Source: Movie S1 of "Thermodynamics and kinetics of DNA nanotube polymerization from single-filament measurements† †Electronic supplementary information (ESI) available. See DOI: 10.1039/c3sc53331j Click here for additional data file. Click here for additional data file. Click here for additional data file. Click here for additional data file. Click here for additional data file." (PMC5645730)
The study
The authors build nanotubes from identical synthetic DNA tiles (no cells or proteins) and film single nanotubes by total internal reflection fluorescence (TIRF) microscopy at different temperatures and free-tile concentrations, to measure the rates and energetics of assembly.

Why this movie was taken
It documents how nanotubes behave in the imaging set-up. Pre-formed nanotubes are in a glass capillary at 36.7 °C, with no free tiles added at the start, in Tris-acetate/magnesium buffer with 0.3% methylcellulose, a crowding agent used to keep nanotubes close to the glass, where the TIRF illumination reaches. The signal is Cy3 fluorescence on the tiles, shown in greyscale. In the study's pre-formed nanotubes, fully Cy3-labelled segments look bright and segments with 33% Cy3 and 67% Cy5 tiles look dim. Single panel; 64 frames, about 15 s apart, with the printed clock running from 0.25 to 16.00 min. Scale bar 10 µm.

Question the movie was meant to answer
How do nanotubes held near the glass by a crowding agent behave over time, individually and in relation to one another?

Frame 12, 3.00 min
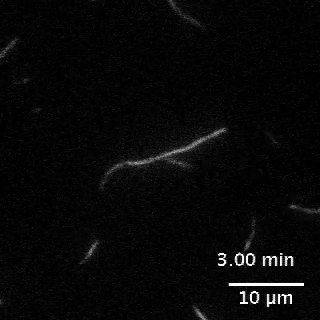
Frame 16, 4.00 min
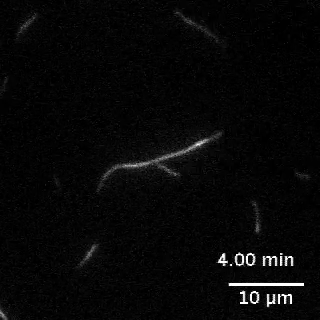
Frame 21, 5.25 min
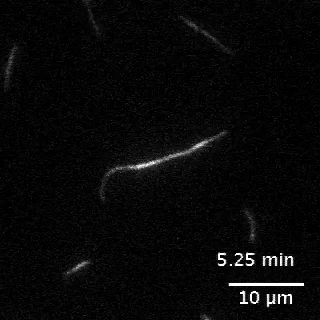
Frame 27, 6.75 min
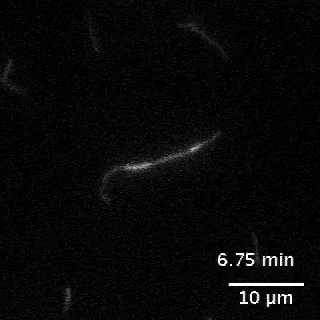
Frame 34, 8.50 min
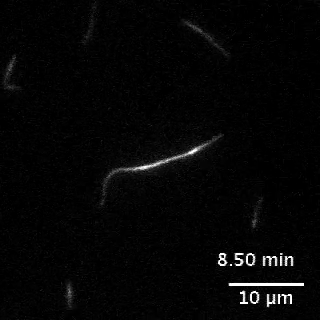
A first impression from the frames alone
The long nanotube slides through a bend that stays fixed in space, as in reptation along a curved path. Seen: the bend forms around 2.5-3 min and stays at almost the same place to 16 min, although both tube ends shift. From 8.50 to 8.75 min and from 10.00 to 10.50 min both ends move the same way along the contour by about 1-1.5 µm, and the tail lengthens or shortens while the bend stays put. The notes record a larger slide and return near 12.00-12.25 min. The bend also survives the loss of the paired tube. Known: a thermal bend should fluctuate and relax, and a lattice kink should travel with the tube. Inference: the path is set from outside, by a methylcellulose cage (reptation) or by a local glass contact that permits sliding. The agent would then be guiding filaments as well as pressing them to the glass.

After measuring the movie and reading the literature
DNA nanotube slides through a stationary bend
One long DNA nanotube repeatedly slides lengthwise by up to 2 µm while its bend stays in nearly the same place on the glass, so the bend belongs to the path and not to the tube; the source paper already describes such snake-like movement in the crowding polymer.

Nanotubes of DNA tiles were filmed at a glass wall, pressed there by methylcellulose. The first reader saw one long tube slide through a bend that stayed in place and read this as reptation, the snake-like motion of a filament along its own path. What holds the path cannot be tested here, because no movie lacks the polymer. That part is inference.

The observation itself holds, for one tube. The bend appears at about 3 min and lasts to 16 min. In 11 of 11 large steps in which both ends moved the same way, the bend moved less than half as far, and in 10 of 11 no more than 25%. The clearest is frames 47 to 49: the tube slides about 2 µm and returns while the bend shifts by 0.01 and then 0.23 µm, and the contours overlay except at the ends. Over frames 20-64 the bend follows 0.06±0.03 of each slide; a kink built into the tube would give 1. A built-in kink and a permanent stuck point are therefore excluded.

Some results limit this. The bend creeps by about 0.1 µm per minute; another tube creeps similarly, so the field may drift. The tail beyond the bend pivots, so only the bend's place is kept. The brightness pattern along the tube moved less than the ends, and one pair disagreed, perhaps because two tubes overlap.

Is the holder one contact on the glass or the matrix along the whole tube? A single contact should give least sideways motion at the bend. I found 0.04-0.07 µm per frame all along the body, with no minimum at the bend. That favours confinement along the length, but may be near the tracing limit. Pairing with a second tube does not maintain the bend: it stays for the last seven frames after the partner fades. I give matrix-guided reptation about 75%.

In the other movies, an S4 tube keeps a hairpin in place while its arm changes length, and an S3 tube keeps a bend before changing path. Both were seen by eye; the one numerical test, on S3, was inconclusive.

The paper has the main idea. Fig. 3 says the matrix confines tubes, that they reptate mostly lengthwise, and that one switched paths. Supplement page S14 prints stills of this movie with the bend visible, marking only the short tubes. The nearest other paper opened, PMC8879693, tracks DNA nanotubes reptating in actin networks. What is left is one measured bend: a clear example of behaviour the authors state.

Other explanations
1. One local glass contact acting as a sliding guide (about 12%). For: one strong bend, tail pivots beyond it. Against: no local minimum of sideways motion at the bend. Not excluded.
2. Lattice kink carried by the tube (under 2%): predicts slope 1; measured 0.06±0.03.
3. Irreversible sticking at one point (under 2%): excluded by slides of about 2 µm through the bend.
4. Stiffness step at the end of the paired segment as sole cause (about 5%): the bright edge lies 10-20 px (1.5-2.7 µm) to the head side of the bend in most sampled frames, but at frame 61 the edge measure reads -2 px, once the partner is gone. Against: after the bright partner fades near frame 57 the bend stays, about 0.1 µm sd over frames 58-64 while the head ranges over 0.8 µm. This covers only 7 frames.
5. Slow thermal bend in a viscous fluid (about 5%): persistence length about 25 µm makes it affordable, but viscosity alone should not hold its place during slides (inference; no relaxation time was measured).
6. Tracing artefact (about 1%): ends are independent and overlays are visible.

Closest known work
PMC5645730 (source; passages and Figs 3, 4, S14 opened): reptation of the same tubes in the same methylcellulose, with path switching, stated and plotted. Left over here: one measured case of bend position against slide.
PMC8879693 (passages opened): nearest other paper; single DNA nanotubes reptating in F-actin networks, persistent reptation tube in crosslinked ones. Differs: different matrix, not pressed to glass, transverse midpoint MSD. It cites Käs 1994, Romanowska 2009 and Fakhri 2010 on directly imaged reptation and tubes; these were not opened.
PMC2443286 (passages opened): methylcellulose bundles actin; no reptation passage returned.
PMC6432445 and PMC5799238 (search abstracts only): tube curvature and hairpins in actin solutions; simulated entangled semiflexible polymers.

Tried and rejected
Curvature-peak and curvature-centroid locators jumped and were replaced by a tangent crossing. A fixed-threshold end finder lost the dim tail. Head-arc against head-position shares an end error, so it was repeated with the opposite end. Internal-pattern correlation was partly contrary. The S3 test was inconclusive; S4 was viewed, not measured. Field drift was checked on one other tube only. No adjacent frames are identical (mean difference 2.9-6.6), but background falls from 6 to 0 and tube brightness jumps at frame 32, which affects threshold lengths. Ten searches found nothing closer than the papers listed.

